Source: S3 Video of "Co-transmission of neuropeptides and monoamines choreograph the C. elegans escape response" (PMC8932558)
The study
The authors ask how a neuropeptide, FLP-18, and a monoamine, tyramine, both made by the RIM neurons, affect what the nematode Caenorhabditis elegans does after a mechanical stimulus. They compare wild-type worms with mutants and with worms that overexpress FLP-18.

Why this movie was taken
It is the wild-type reference for the touch assay; a companion movie shows a FLP-18 overexpressing animal. One wild-type worm moves freely on an agar plate. The methods describe young adults on a thin lawn of OP50 bacteria, filmed through a dissecting microscope with a digital camera. During the movie an eyelash is used to touch the worm gently behind the head. Single panel, greyscale transmitted light, no fluorescent marker. The shallow winding lines on the surface appear to be worm tracks. 122 frames, of which about 82 are distinct, so some are repeats. Frame interval and scale are not stated, and no clock or scale bar is seen in the first and last frames.

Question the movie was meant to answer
How do the head and body of a wild-type worm move before and after a gentle touch behind the head?

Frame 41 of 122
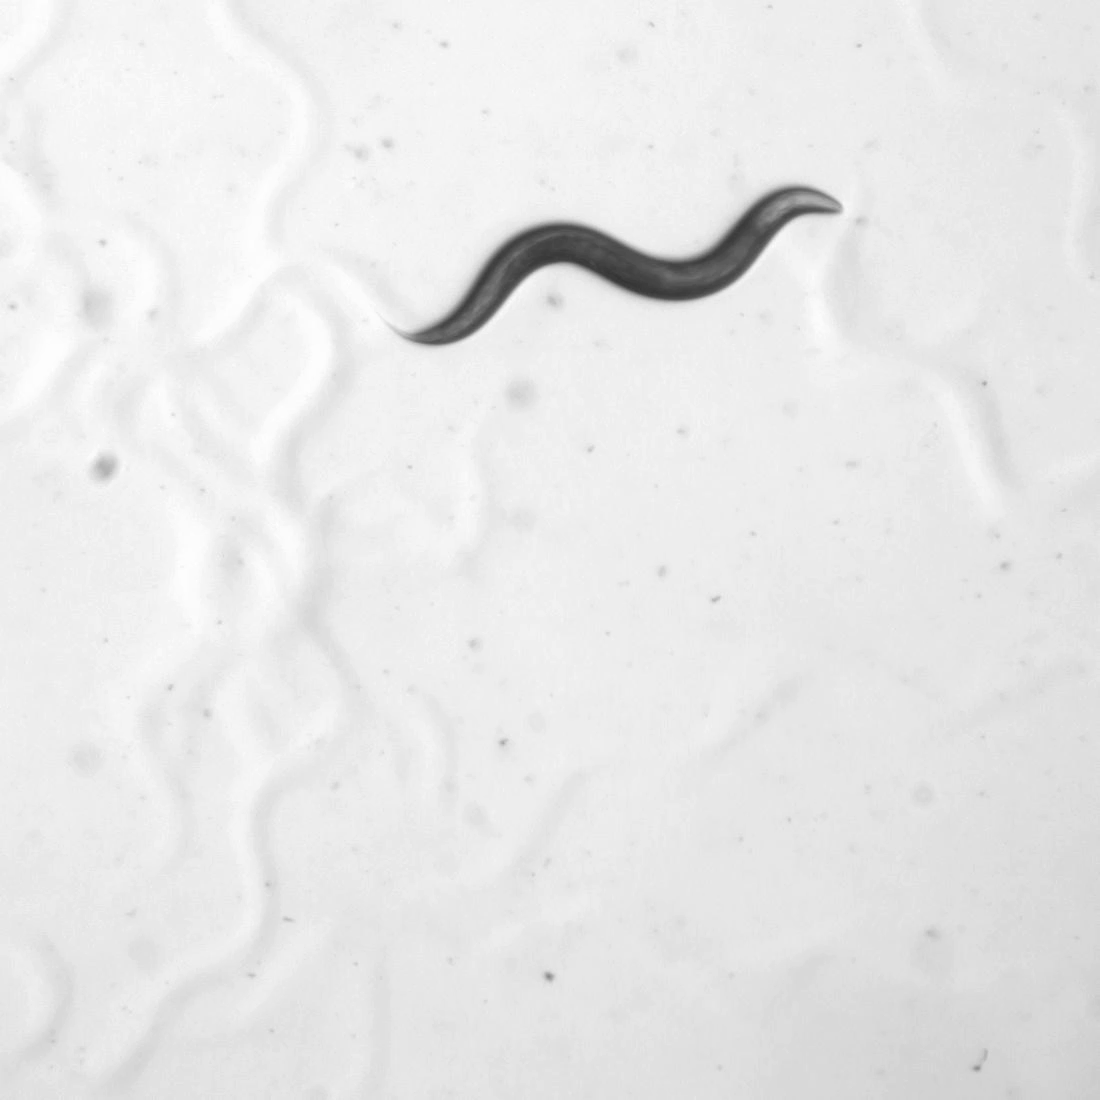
The animal is a nematode whose crawling circuit can be switched between forward and reverse. Body-wall muscles on its dorsal and ventral sides contract alternately, so bends travel along the body and push against the agar. From other work, AVB interneurons and B-type motor neurons drive forward crawling, while AVA, AVD and A-type motor neurons drive reversal. A gentle touch behind the head excites the ALM and AVM touch neurons, which shift this balance toward backing. RIM, active with the reversal circuit, releases tyramine, which opens the LGC-55 chloride channel in neck muscle and stills the side-to-side head movements that accompany forward crawling. RIM also makes FLP-18, so this wild-type response is the baseline for judging altered peptide levels.

No eyelash is in view, so the worm is not being touched in this frame. Its body holds smooth, alternating bends from the blunter head, paler around the pharynx, to the thin, whip-like tail, which shows that motor neurons are coordinating opposing muscles along its length. The head is curved to one side. A groove continuing behind the tail fits forward crawling, but older tracks also lie near the head, so one posture cannot settle direction or whether the head is swinging.

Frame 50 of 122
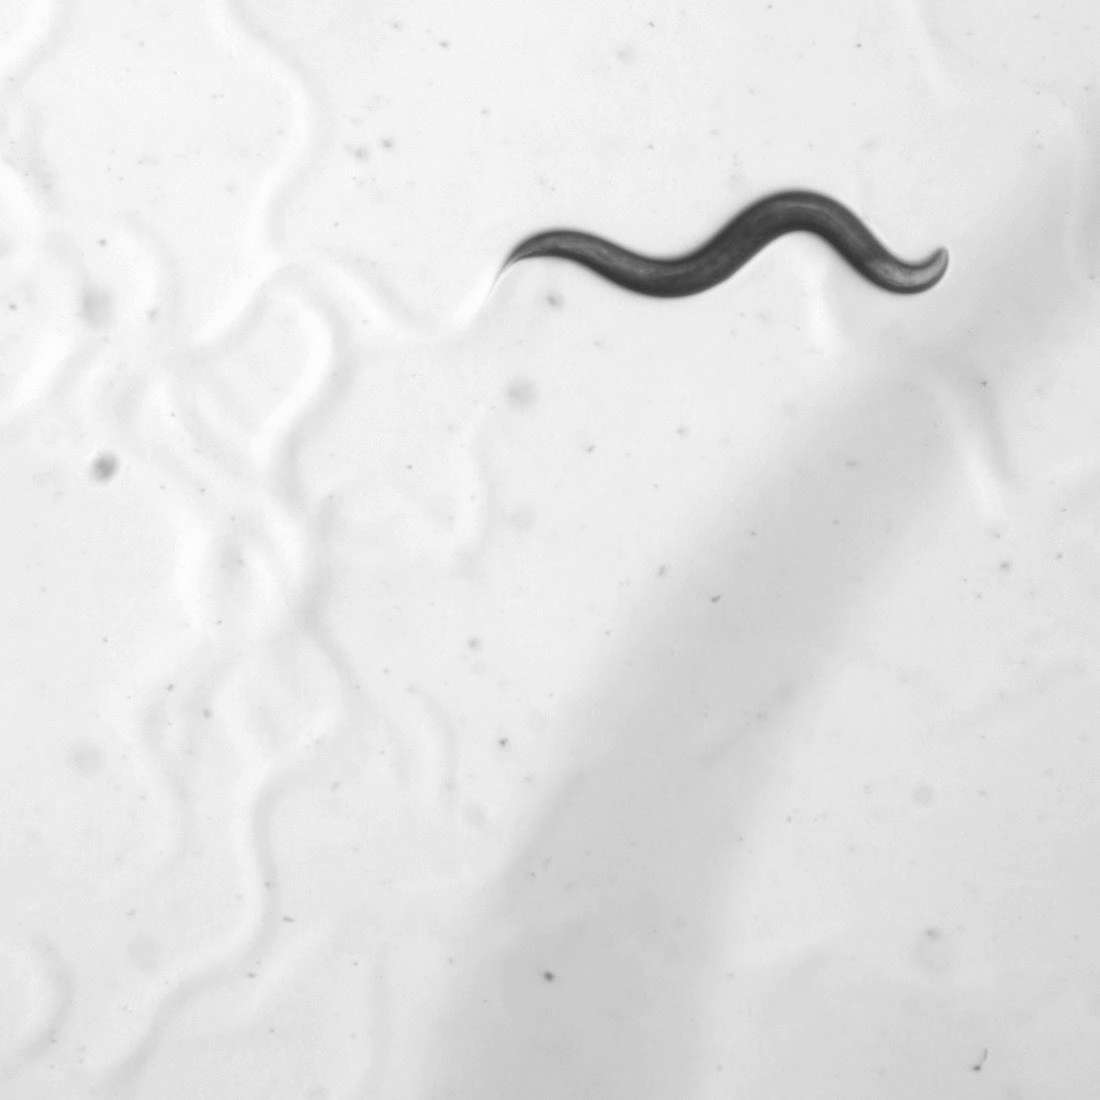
The worm is crawling forward with its head swinging freely, which settles the direction and head movement that the previous note left open. Its tail slides along the groove cut by the body ahead of it, while the bends stay almost fixed on the agar. Each bend is therefore travelling from head to tail along the body at about the speed the animal advances, so muscle force becomes movement with little slipping.

The head first bends to one side, then curls its tip back to the other, starting the next body bend. This fits head and neck muscles alternating without tyramine's brake, with AVB and B-type motor neurons probably dominating and RIM little engaged, though no neural activity is recorded here.

Forward drive is already weakening by the end: the body slides along its path by about 3 to 4% of its length per frame, then by only 2% and 1% in the last two. A blurred shadow, probably the tool carrying the eyelash, approaches the head as this happens, but no contact is visible. The slowing could be spontaneous or a response to the approach. The worm has not reversed, so the head curl still reads as part of the crawling rhythm rather than a touch response.

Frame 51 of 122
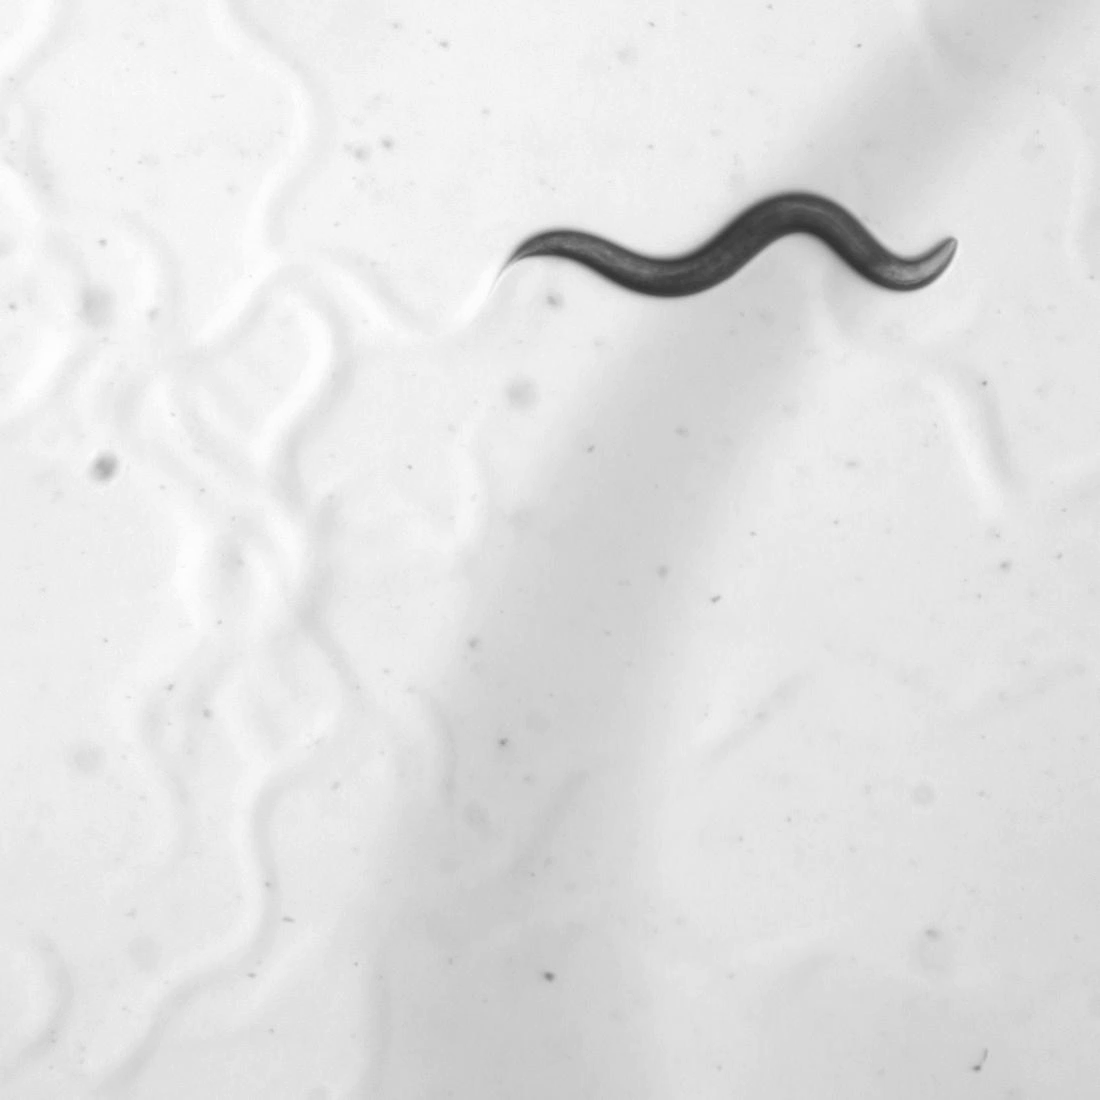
The worm's head is uncurling while the rest of its body stays almost in place. The tip opens out from its tight curl and reaches a little farther forward, yet the tail has barely advanced along its groove and the body bends keep nearly the same positions and depth. The neck muscles on the inside of the curl are therefore probably relaxing, perhaps with the opposite side pulling, without a matching advance of the body wave.

This could be an ordinary head swing caught over too short an interval to show crawling, or forward drive beginning to falter. The blurred shadow now crosses the front half of the body, but no eyelash tip or indentation shows contact, so ALM and AVM activation cannot be inferred. The animal is not clearly backing, and the moving head gives no evidence yet of tyramine's brake.

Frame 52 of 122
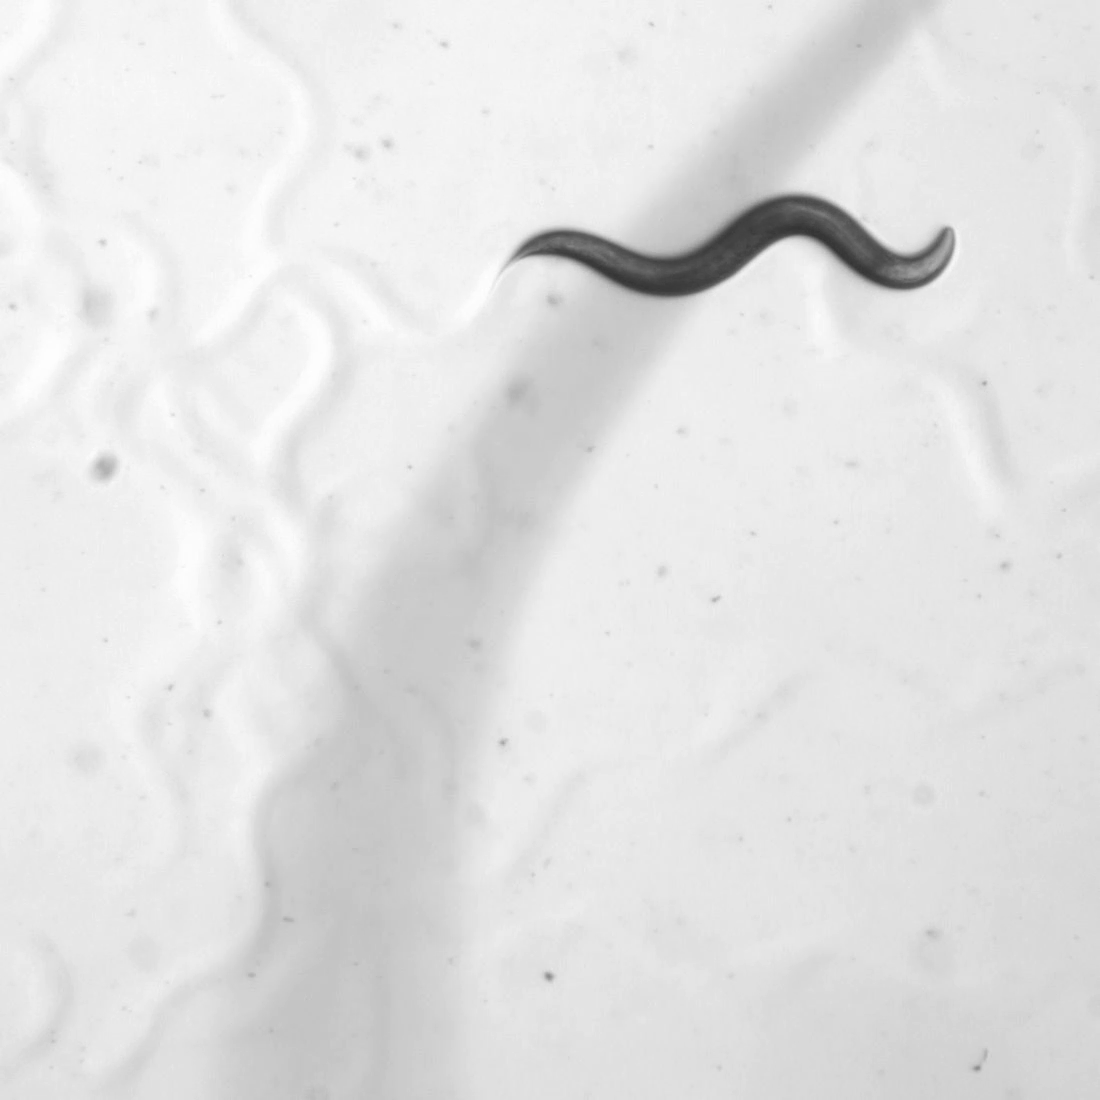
The worm's head is bending again while the rest of its body stays almost still. The tip curls back toward the side it had just opened from, tightening the neck bend, but the tail and the crests and troughs of the body hold their places. Muscles on the inside of the curl have probably shortened again, so the uncurling in the last note was a brief swing rather than a lasting relaxation. From other work, head motor neurons such as RMD and SMD can move the nose partly independently of the body wave, which fits this small back-and-forth movement.

A head that still bends argues against a full tyramine brake on the neck. The body wave seems paused, but over one interval that could be a short hesitation. The tool's shadow is now narrower and crosses the midbody, with no visible contact behind the head. The worm shows no clear backing, so there is still no sign of a touch response.

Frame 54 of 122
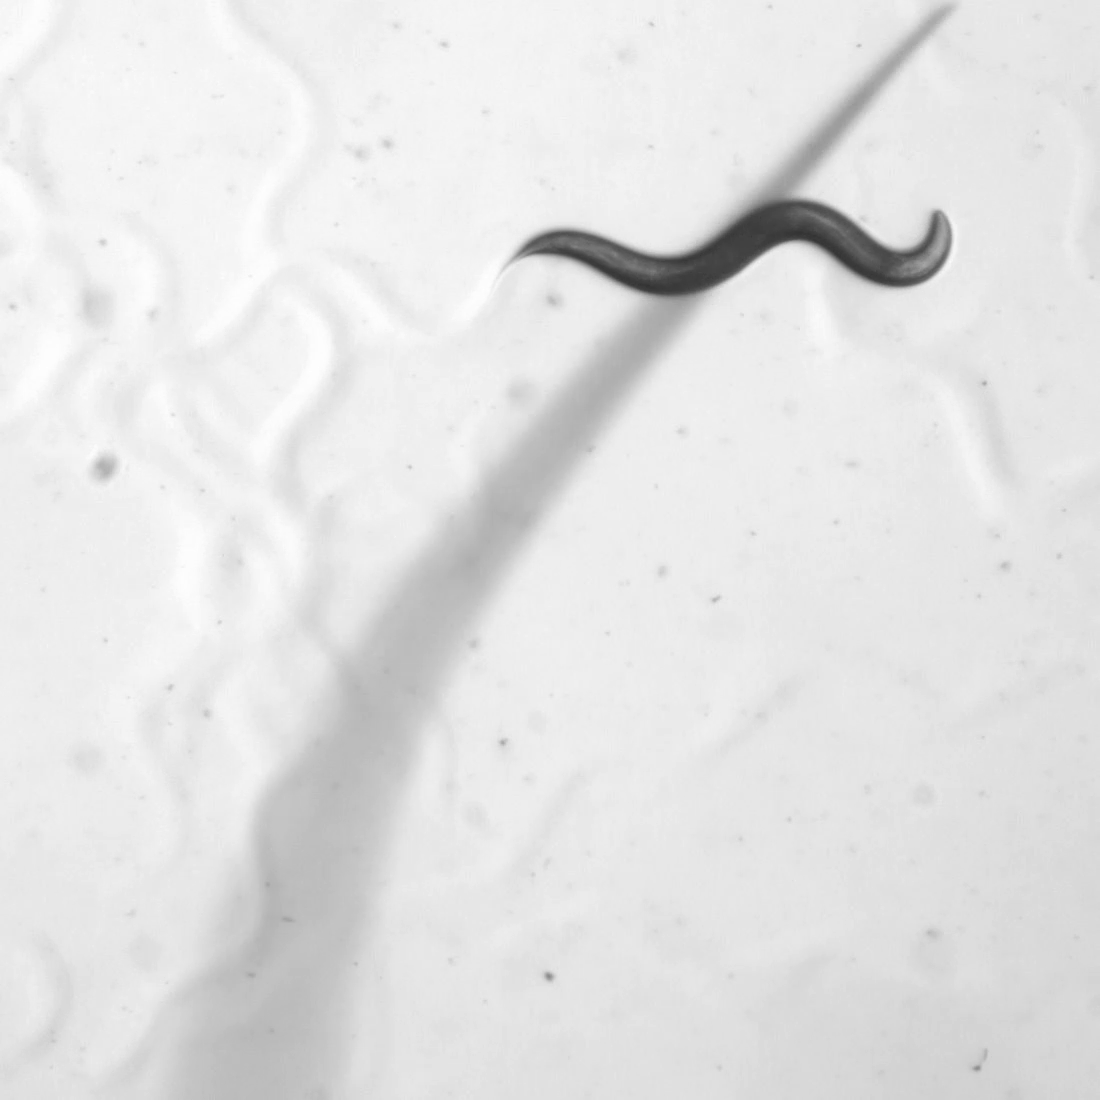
The worm is still steering its head while the body wave stays nearly stalled. The neck bend tightens steadily, carrying the nose further back toward the side it was already turning to, while the tail tip does not shift along its groove. Muscles on the inside of the curl are therefore probably still shortening, so the head and neck are not yet held still as tyramine's brake would be expected to do. The pause has now lasted several frames, which makes a real hesitation in forward drive more likely, though its cause is unclear.

The eyelash is sharpening as it comes down toward the worm's focal plane, crossing the body just ahead of its middle. From other work, touch neurons fire when indentation opens their MEC-4 channels. The anterior bend flattens very slightly, but the body outline shows no dent, so light contact is possible but not demonstrated. The worm's tail has not backed up, so reversal has not begun.

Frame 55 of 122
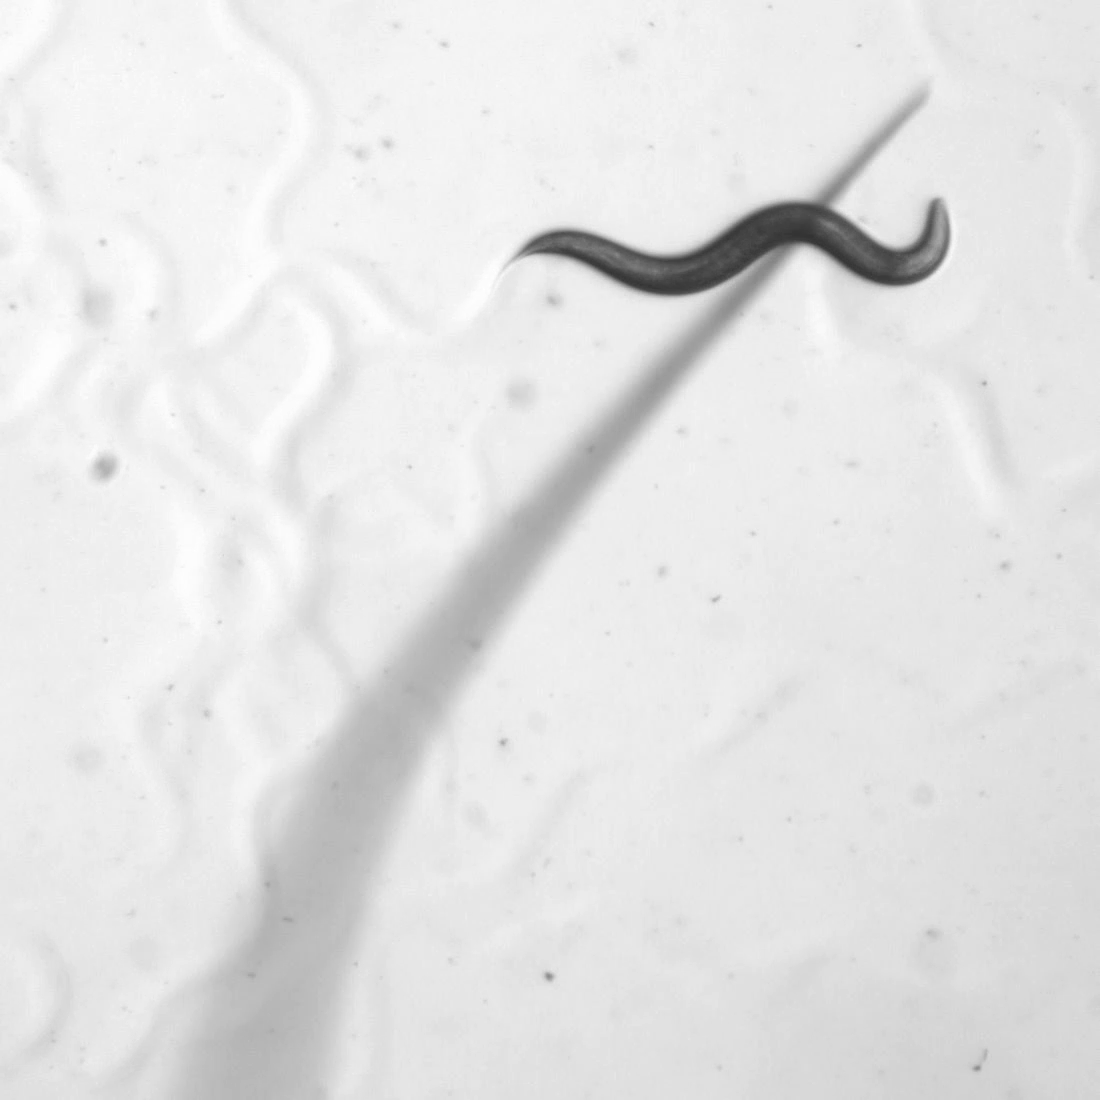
The worm's head is still curling in the same direction while its body wave stays on hold. The neck bend tightens a little more, carrying the nose up and slightly back, so muscles on the inside of the curl are probably still shortening. Over the last few frames the head has turned steadily to one side, as it would in the first half of a head swing, yet the crests, troughs and tail tip hold their places. Head motor neurons are therefore probably still working while the forward wave makes almost no progress. The neck shows no sign of tyramine's brake yet, although one small movement cannot rule out weak release from RIM.

The eyelash is finer and sharper and now crosses the bend ahead of midbody. From other work, ALM and AVM processes run through this anterior region, so contact here could excite them and favour backing. The body wall is not visibly dented or pushed aside, however, and the tail has not retreated, so neither touch nor reversal is shown.

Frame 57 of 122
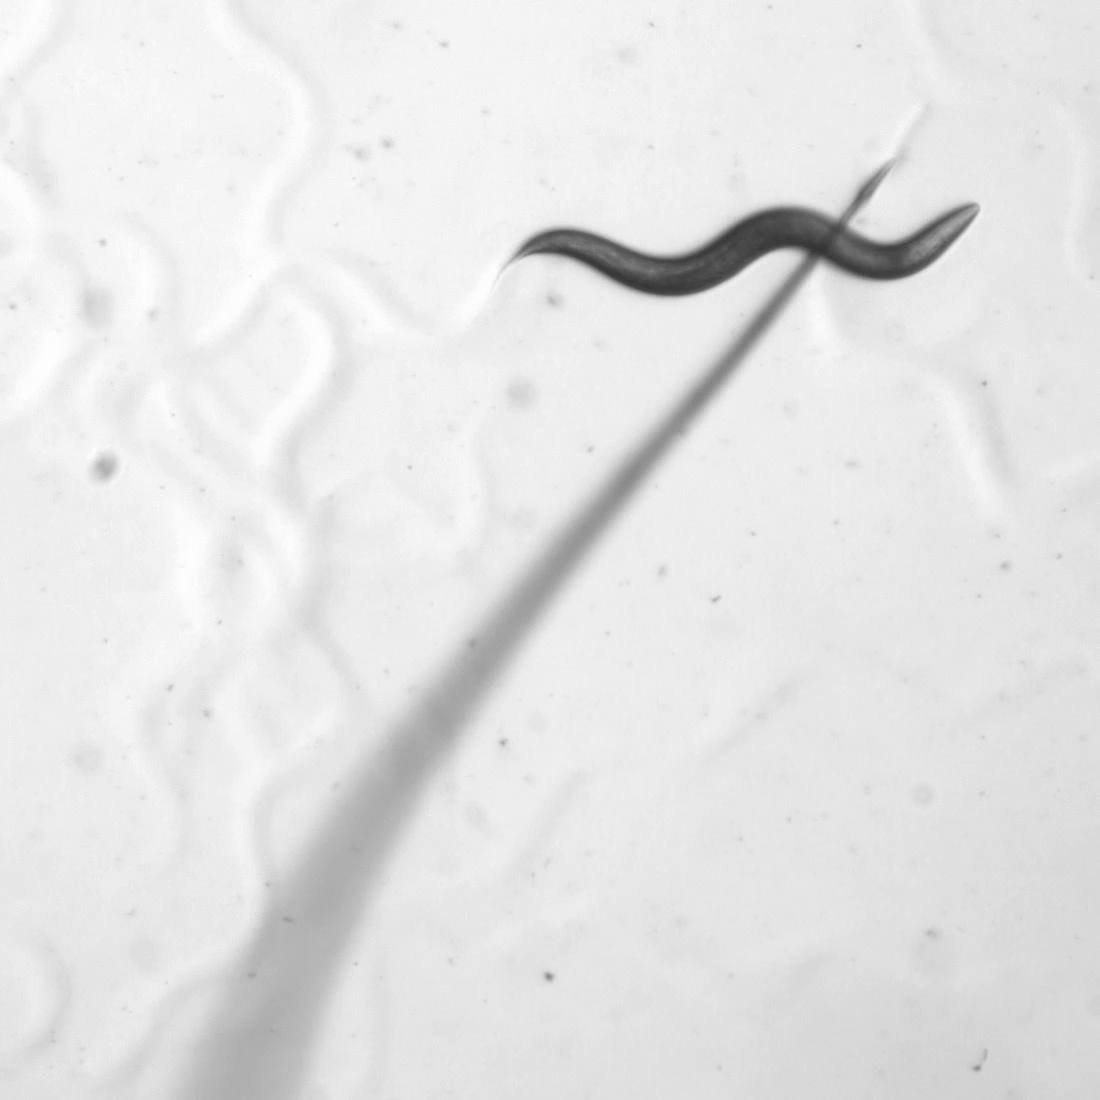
The worm is now very probably being touched, and its head has opened from a tight curl into a nearly straight line. The eyelash is sharp where it crosses the body behind the head, and a fresh groove lies just past its tip, so the hair has reached the agar and been drawn back across the animal. From other work, indentation here opens MEC-4 channels in ALM and AVM, which excite the backing circuit.

Most of the uncurling comes as the hair first reaches the surface, then continues more slowly, and it exceeds the earlier small swings. The curled-side neck muscles have probably relaxed, which would fit early tyramine inhibition through LGC-55, but a normal head swing or the hair's push could do the same. The anterior bends flatten and shift slightly tailward, perhaps dragged by the hair. The tail and rear bends hold still, so reversal has not begun, and whether the head now stays quiet remains open.

